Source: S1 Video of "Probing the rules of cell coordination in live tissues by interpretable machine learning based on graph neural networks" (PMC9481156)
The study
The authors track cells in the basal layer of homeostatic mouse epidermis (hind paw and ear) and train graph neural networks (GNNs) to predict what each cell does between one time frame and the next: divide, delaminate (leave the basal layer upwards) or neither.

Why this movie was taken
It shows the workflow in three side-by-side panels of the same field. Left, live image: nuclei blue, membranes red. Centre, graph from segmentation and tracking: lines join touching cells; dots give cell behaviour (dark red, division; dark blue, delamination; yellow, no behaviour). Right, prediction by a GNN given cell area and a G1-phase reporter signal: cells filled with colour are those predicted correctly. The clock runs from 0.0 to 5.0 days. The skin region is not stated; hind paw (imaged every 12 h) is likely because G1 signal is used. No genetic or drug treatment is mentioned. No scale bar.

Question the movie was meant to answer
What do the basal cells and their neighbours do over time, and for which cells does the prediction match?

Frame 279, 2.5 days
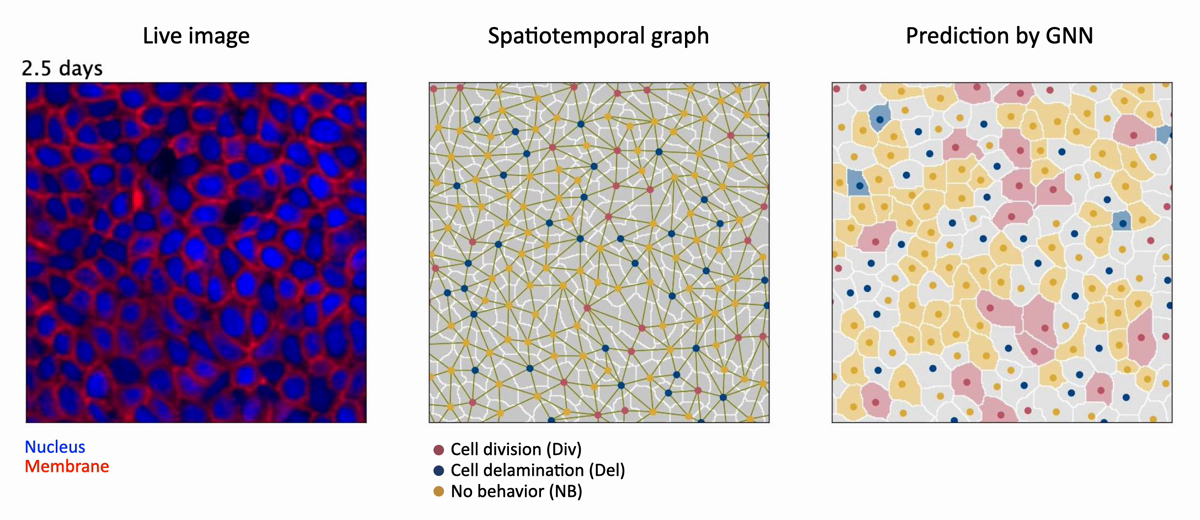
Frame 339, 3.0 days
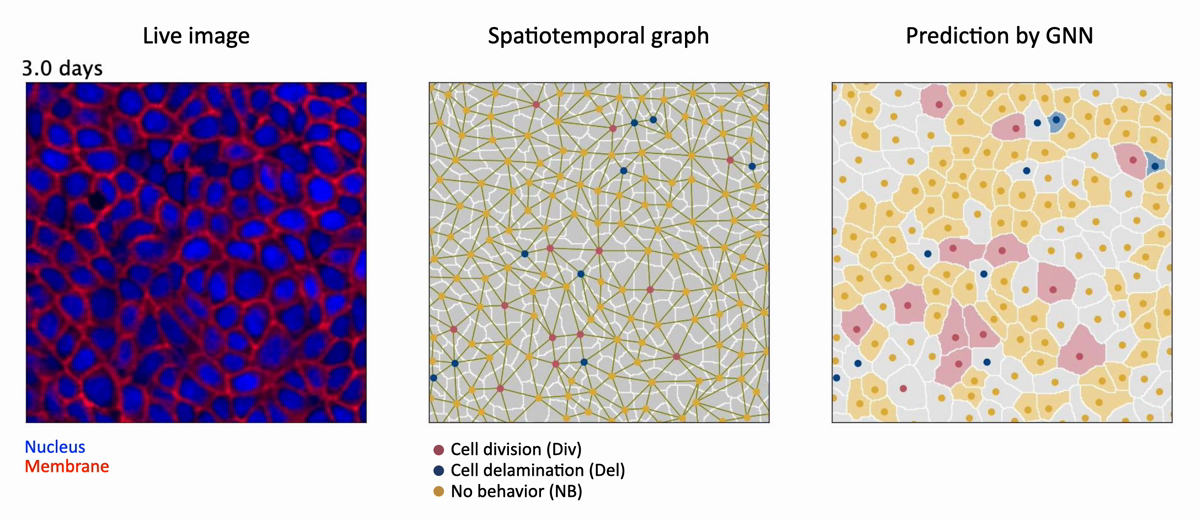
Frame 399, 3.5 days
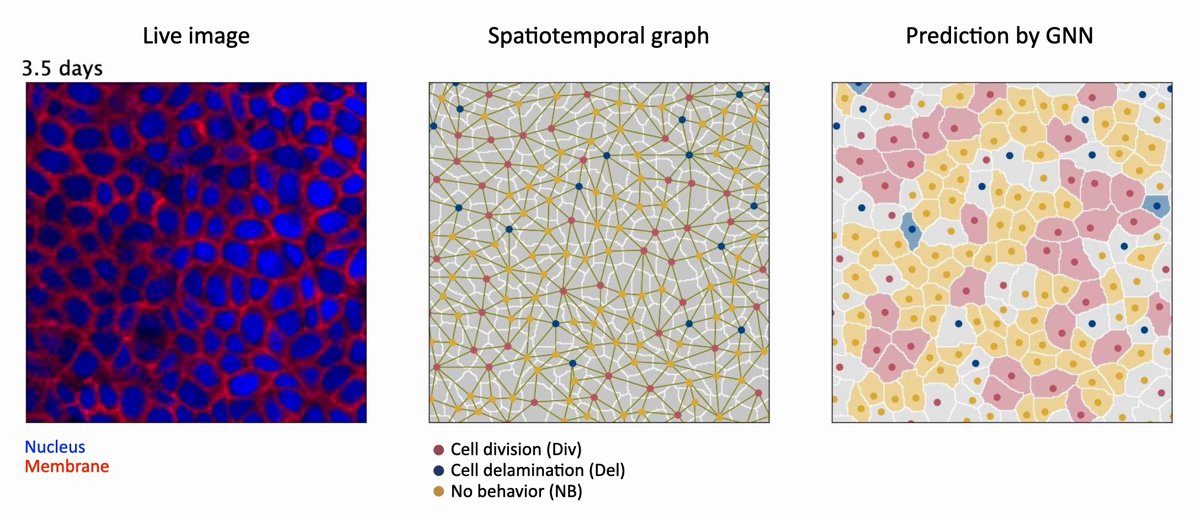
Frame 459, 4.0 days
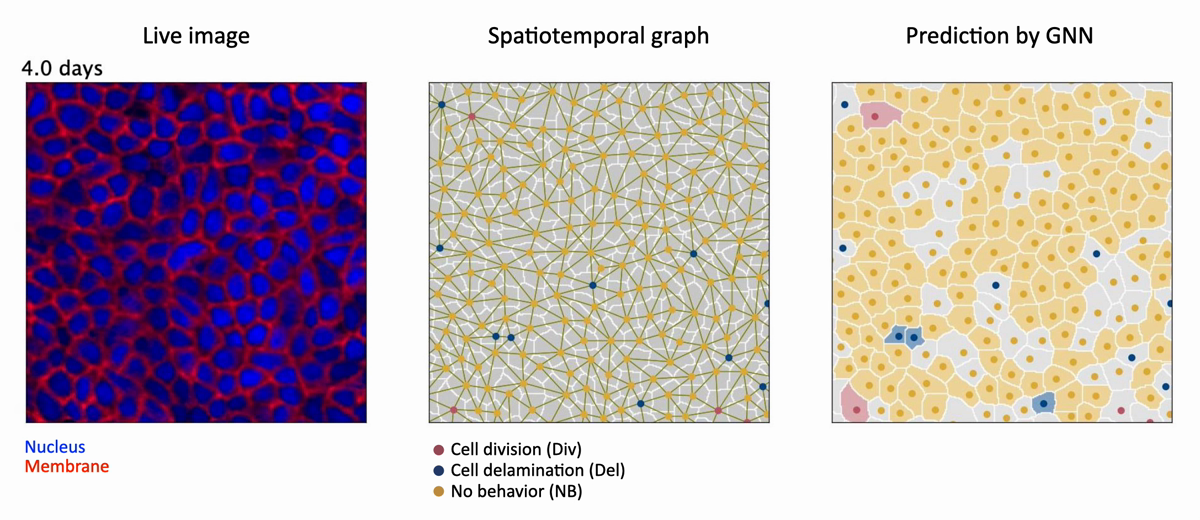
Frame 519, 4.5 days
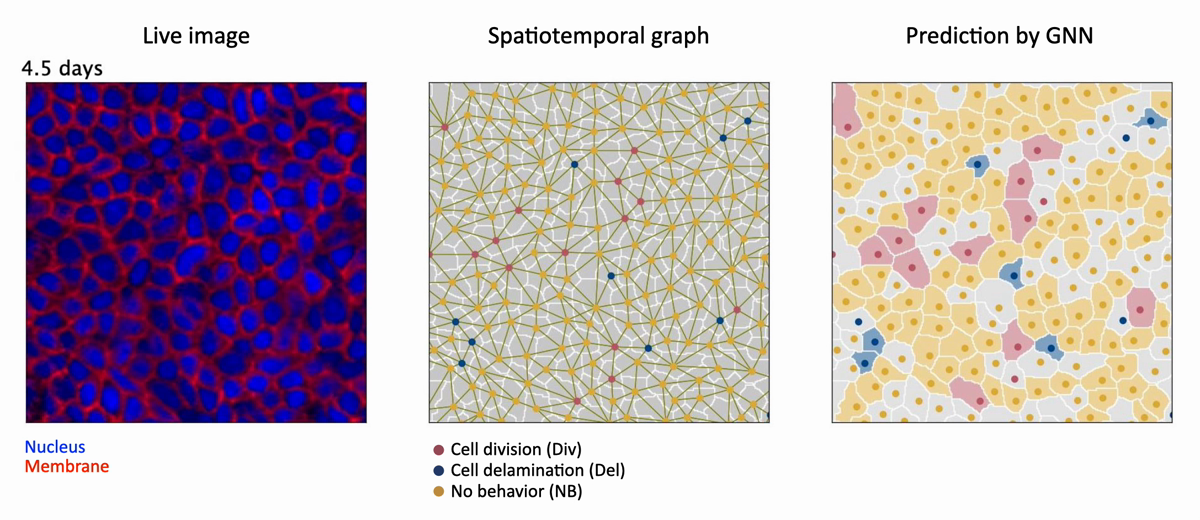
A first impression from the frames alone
The model's apparent errors at 3.0 days may be early readings of cells waiting for a division gate. Seen: of cells quiet at 3.0 days and called to divide at 3.5, about two-thirds were unmatched at 3.0, against about one in seven of those that stayed quiet. Inference: the model, given area and G1 signal but apparently no time of day, may recognise cells that are ready but held back, so some errors would be correct in state and wrong in timing. Time of day or another permissive cue would then be a missing input. The unmatched quiet cells at 4.0 days did not foretell the 4.5-day dividers, so the effect may be limited to one wave, and the display does not show which wrong class was predicted.

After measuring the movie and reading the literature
Model's missed quiet cells often divide next
In one field of mouse paw skin, 23 of the 35 quiet cells that a computer model got wrong at day 3.0 divided in the next half-day interval, against 10 of 62 it got right, probably because the model already read these cells as large, old and close to dividing; whether anything held them back is untested.

What cannot be tested comes first. The movie shows only whether a call was right, not which wrong class was chosen; there is one field, and the hours of imaging are not given. A gate on division is therefore untested here.

The count itself holds. I segmented the prediction panel, read each cell's fate and whether it was coloured, and linked cells between frames. Of quiet cells that divided at 3.5 days, 23 of 33 were unmatched at 3.0, against 8 of 54 that stayed quiet. Spatial clustering and cell area do not account for it. The first reader thought it might be limited to one wave; it is as strong from 2.0 to 2.5 days (11 of 15 against 11 of 64) and weaker from 1.5 to 2.0. In the other five testable intervals it is absent.

A surrogate built from area and tracked age assigns 25 of the 35 unmatched quiet cells at 3.0 to division, and 18 of these divided next; so did 5 of the 10 it assigns to delamination. Over the whole movie, division-like unmatched cells divided next in 35 of 97 cases, correctly called quiet cells in 57 of 730. Reading these errors as right in state and early in time is a fair inference.

Such early calls are expected. The loss is weighted against common fates, and the authors state that cells grow before dividing and that age is informative. The future dividers were old, mostly below the size of cells dividing at 3.0, and 18 of 23 grew.

Two measurements count against leaving it there. Future dividers grew less over 3.0 to 3.5 days than in any of the six other intervals compared, and size and age together predict only 10.2 divisions at 3.5 where 33 occurred. Something else timed that wave. A daily cue is possible: at equal area, cells divided about twice as often at half-day as at integer-day frames from 1.0 days on, and epidermal division is known to be diurnal. But the alternation weakens to p=0.067 without the 3.5-day frame and 0.11 without 3.5 and 4.0; the first two frames run the other way; and 3.0 days was hardly closed, with 13 divisions against 15.0 expected. A response to the 31 delaminations at 2.5 days fits too, since the paper plots net growth around delaminated cells.

The source paper reports the ingredients and notes uneven frames, but in what I could read it does not follow misclassified cells. What remains is a modest, real property of an early-calling classifier, with the timing cue unresolved. Class scores for both paw fields, with clock time, would settle it.

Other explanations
1. Early reading plus a time-of-day gate; about 20-25%. For: from 1.0 d on, at equal area, division is commoner in half-day frames (at least 1000 px2, 40/70 v 22/77; 850-1000, 21/77 v 8/74). Half-minus-integer observed/expected after area and age: frame-permutation p=0.03, one-sided, post hoc. Small growth at 3.0->3.5. Epidermal S and M phases are diurnal in mice. Against: p=0.067 without the 3.5 d frame and 0.11 without 3.5 and 4.0; 0.0/0.5 d runs the other way (observed/expected 1.22 v 0.65); at 3.0 it was 0.87, hardly a closed gate; no early reading at 4.0; clock hours unknown.
2. Early reading plus a non-circadian wave, for example divisions following the 31 delaminations at 2.5 d, as the paper's paw data show net growth around delaminated cells over 1-2 d (Fig J i). Not separable from 1 in one field; timing test not run.
3. Unmatched cells at 3.0 mostly called Del; about 5%. Against: 25/35 Div-like. For: 5 of the 10 Del-like ones also divided, so some of the excess is not explained by Div calls.
4. Clustering, border, segmentation or linking artefact; below 2%.

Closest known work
PMC9481156 (source, opened) is nearest: same data and model; area and age as division predictors, weighted loss, frame-to-frame fluctuation. What is left as new: in 2-3 intervals of one field, unmatched quiet cells are enriched for division one interval later.
PMC10128966 (opened, passages): review; S phase in mouse epidermis peaks at night, M phase about 6 h later. Same: time-dependent division. Differs: population data, no prediction errors.
PMC10140546 (opened, passages): Fucci and calcium imaging of the basal layer; no prediction of division timing.
PMC11150372 (not opened, search abstract): division predicted from ERK/Akt dynamics.
PMC6214709 (origin of the paw tracks, to my knowledge): not in the open collection.
A mouse-epidermis size-control paper recalled from memory was not found.

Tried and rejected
Limited to one wave: rejected, 2.0->2.5 is as strong. Area alone: does not remove the effect. Spatial clustering: rejected for 2.0 and 3.0. Mostly Del calls at 3.0: disfavoured. Wave explained by area and age: rejected. Day-night alternation independent of the 3.5 d wave: not established (p=0.067 to 0.15 across models). Two earlier segmentations were replaced. A 24 h horizon adds 1 divider to the unmatched cells of 3.0. Not runnable: class scores, retraining with time of day, other fields.

